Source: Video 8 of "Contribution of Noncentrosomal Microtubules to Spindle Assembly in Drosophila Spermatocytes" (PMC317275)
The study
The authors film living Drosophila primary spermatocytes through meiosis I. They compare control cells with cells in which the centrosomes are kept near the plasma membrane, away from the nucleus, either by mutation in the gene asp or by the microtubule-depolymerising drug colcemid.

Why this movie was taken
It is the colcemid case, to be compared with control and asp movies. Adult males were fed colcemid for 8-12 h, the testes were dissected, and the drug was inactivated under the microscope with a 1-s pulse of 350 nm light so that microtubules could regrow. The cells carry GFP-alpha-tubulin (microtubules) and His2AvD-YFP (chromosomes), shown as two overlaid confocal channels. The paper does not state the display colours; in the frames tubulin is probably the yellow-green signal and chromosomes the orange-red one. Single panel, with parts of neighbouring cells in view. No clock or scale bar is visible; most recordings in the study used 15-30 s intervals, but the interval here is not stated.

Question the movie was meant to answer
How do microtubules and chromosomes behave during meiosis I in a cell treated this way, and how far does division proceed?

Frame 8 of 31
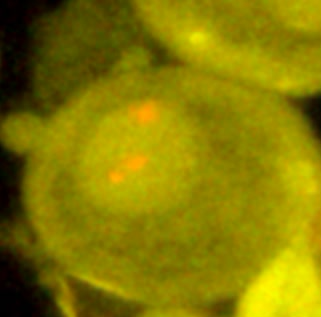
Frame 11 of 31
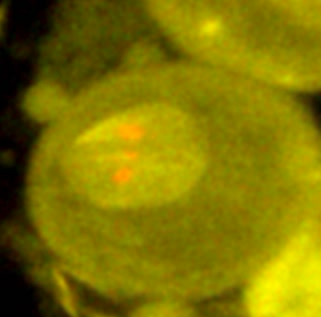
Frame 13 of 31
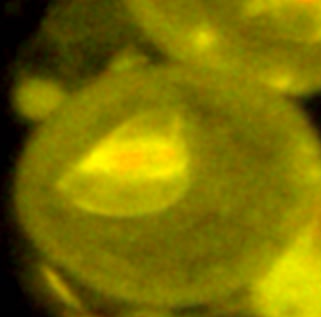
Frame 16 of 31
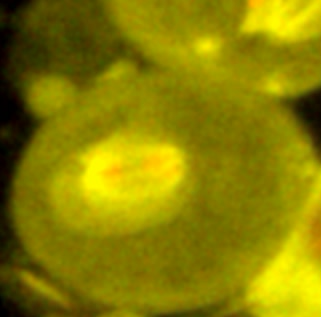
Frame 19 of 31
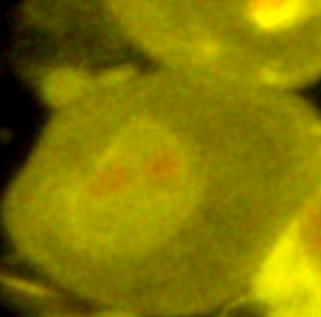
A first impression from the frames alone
First visible microtubules line the former nuclear boundary, including places without chromatin. Seen: faint tubulin streaks appear at the boundary in frame 10. In frames 11-12 a strong tapered bundle runs along it, and other fibres reach the opposite edge. A bright rim persists beside the spindle through frame 15. No visible fibre joins these to the cortical focus. Inference: membranes around the nucleus, or factors held on their inner face, may nucleate or capture microtubules and so seed a spindle without centrosomes. Fibres beside the bivalents in frame 11 leave a kinetochore or chromatin contribution open.

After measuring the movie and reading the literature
Spindle fibres start at old nuclear edge, and inside
In one fly sperm-precursor cell whose centrosomes are stuck at the cell surface, some of the first spindle fibres appear along the edge of the former nucleus, as the authors reported in 2004, but others appear inside it and close to the chromosomes.

When a Drosophila spermatocyte enters meiosis, its nuclear envelope becomes leaky but persists. Here the centrosomes were held at the cell surface, so the first fibres in the nuclear region need another origin.

The missing tests come first. This movie has no membrane, kinetochore or growing-end marker and shows one plane, so it cannot say where fibres nucleate. One stricter test that could be run went against the claim as worded.

What holds, in one cell: fibres do appear on the old boundary. Before frame 10, 0 of 48 edge sectors are brighter than the interior; in frame 10, 3 of 12 are, and in frame 11, 5 of 12. The result survives moving the centre: 36 of 36 runs negative before, 27 of 27 positive in frames 10-12. A lower rim with no chromatin beside it is clearest in frame 13 (+11) and fades by frame 15.

What does not hold: the first fibres do not mainly line the boundary. In frames 10-12 the fibre pixels are no more common near the edge than area predicts (0.32 vs 0.32, 0.30 vs 0.33, 0.15 vs 0.32), and are about 1.6-2 times over-represented near chromatin. None of the 32 chromatin-distant fibre pixels in frame 10 is at the edge; 88 of 224 are in frame 11. The strong bundle lies 9-15 px from a bivalent.

Other movies give mixed support. The second colcemid cell shows edge bundles by eye, but the rim measure there is not specific. The asp cell begins with one focus 20-23 px inside the edge in plane, which may still touch envelope above or below. The control is untestable because asters fill the nucleus.

The best reading is several starting places: the envelope, and the nucleoplasm or bivalents, with fibres then gathered into one spindle (about 60%). Envelope alone, the authors' main model, is about 22% for this cell; chromatin alone about 14%.

The idea is the source paper's headline. It is in the abstract, has its own Results section with ten of ten cells reconstructed, and is in Figures 4 and 7, with timing in Figures 2 and 3. Only these frames are not printed. The authors left a chromatin contribution open. The nearest other paper opened, PMC4042853, used the same drug release with kinetochore and EB1 markers and found membrane, nucleoplasmic and kinetochore sites, the mixed picture measured here. Nothing of substance is left as new.

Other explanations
(a) Envelope only, the source paper's main model: about 22% for this cell. For: authors' 10 of 10 3D cells; rim in frames 10-14. Against: no edge enrichment of fibre pixels and enrichment near chromatin; Video 3 focus 20-23 px inside in plane, though it could touch envelope above or below.
(b) Kinetochores or chromatin only, fibres later reaching the rim: about 14%. For: enrichment near chromatin; foci beside 80% of 58 kinetochores within 4 s. Against: 88 of 224 chromatin-distant fibre pixels in frame 11 are at the edge.
(c) Out-of-plane centrosome: about 3%. No connecting fibre is seen; z was not available, so not tested.
(d) Display or edge artefact: about 1%; 0 of 48 prefibre sectors, 36 of 36 jittered runs.
Tubulin held in by the envelope may assist any of these: nucleoplasm is about 50 levels above cytoplasm before fibres appear; untested as a cause.

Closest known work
PMC317275 (opened; source paper): same experiment, same claim, better evidence (3D stacks, phase contrast, 10 of 10 cells).
PMC4042853, Savoian and Glover 2014 (opened): colcemid release in spermatocytes with tubulin, Aurora B and EB1 markers. Confirms regrowth off the surrounding membranes 'as noted previously' and adds nucleoplasmic and kinetochore sites and dependence on Augmin and gamma-tubulin. This is the mixed pattern measured here. It differs in short in-vitro drug exposure and rapid regrowth.
PMC7328010 (abstract only): peripheral microtubule cage in C. elegans oocytes.
Left as new: nothing of substance; only a pixel count for one cell.

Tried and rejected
Unaligned rim measure: negative everywhere, mask leaked and edge blur included; replaced by edge-aligned profiles after one crash.
Whole-area edge enrichment of fibre pixels: run as a stricter test of the claim, came out negative, and narrowed it.
A lower threshold (+15) was also tried: edge fractions 0.13, 0.23, 0.16 vs 0.32-0.33, again no enrichment; at +15 about 30 pixels pass in each of frames 6 and 9, mostly at chromatin, so channel bleed cannot be excluded there; at +20 none pass.
Rim measure in Video 4: not specific, since prefibre frames reach +9.5 as the cell is less even and edges are hard to fix.
My first eye estimate for the Video 3 focus (15-18 px inside) was corrected to 20-23 px.
Brightest-spot search in Video 4 caught a neighbour at frame 14.
Frames 13-15: sectors facing the spindle are strongly negative because the spindle fills the interior window.

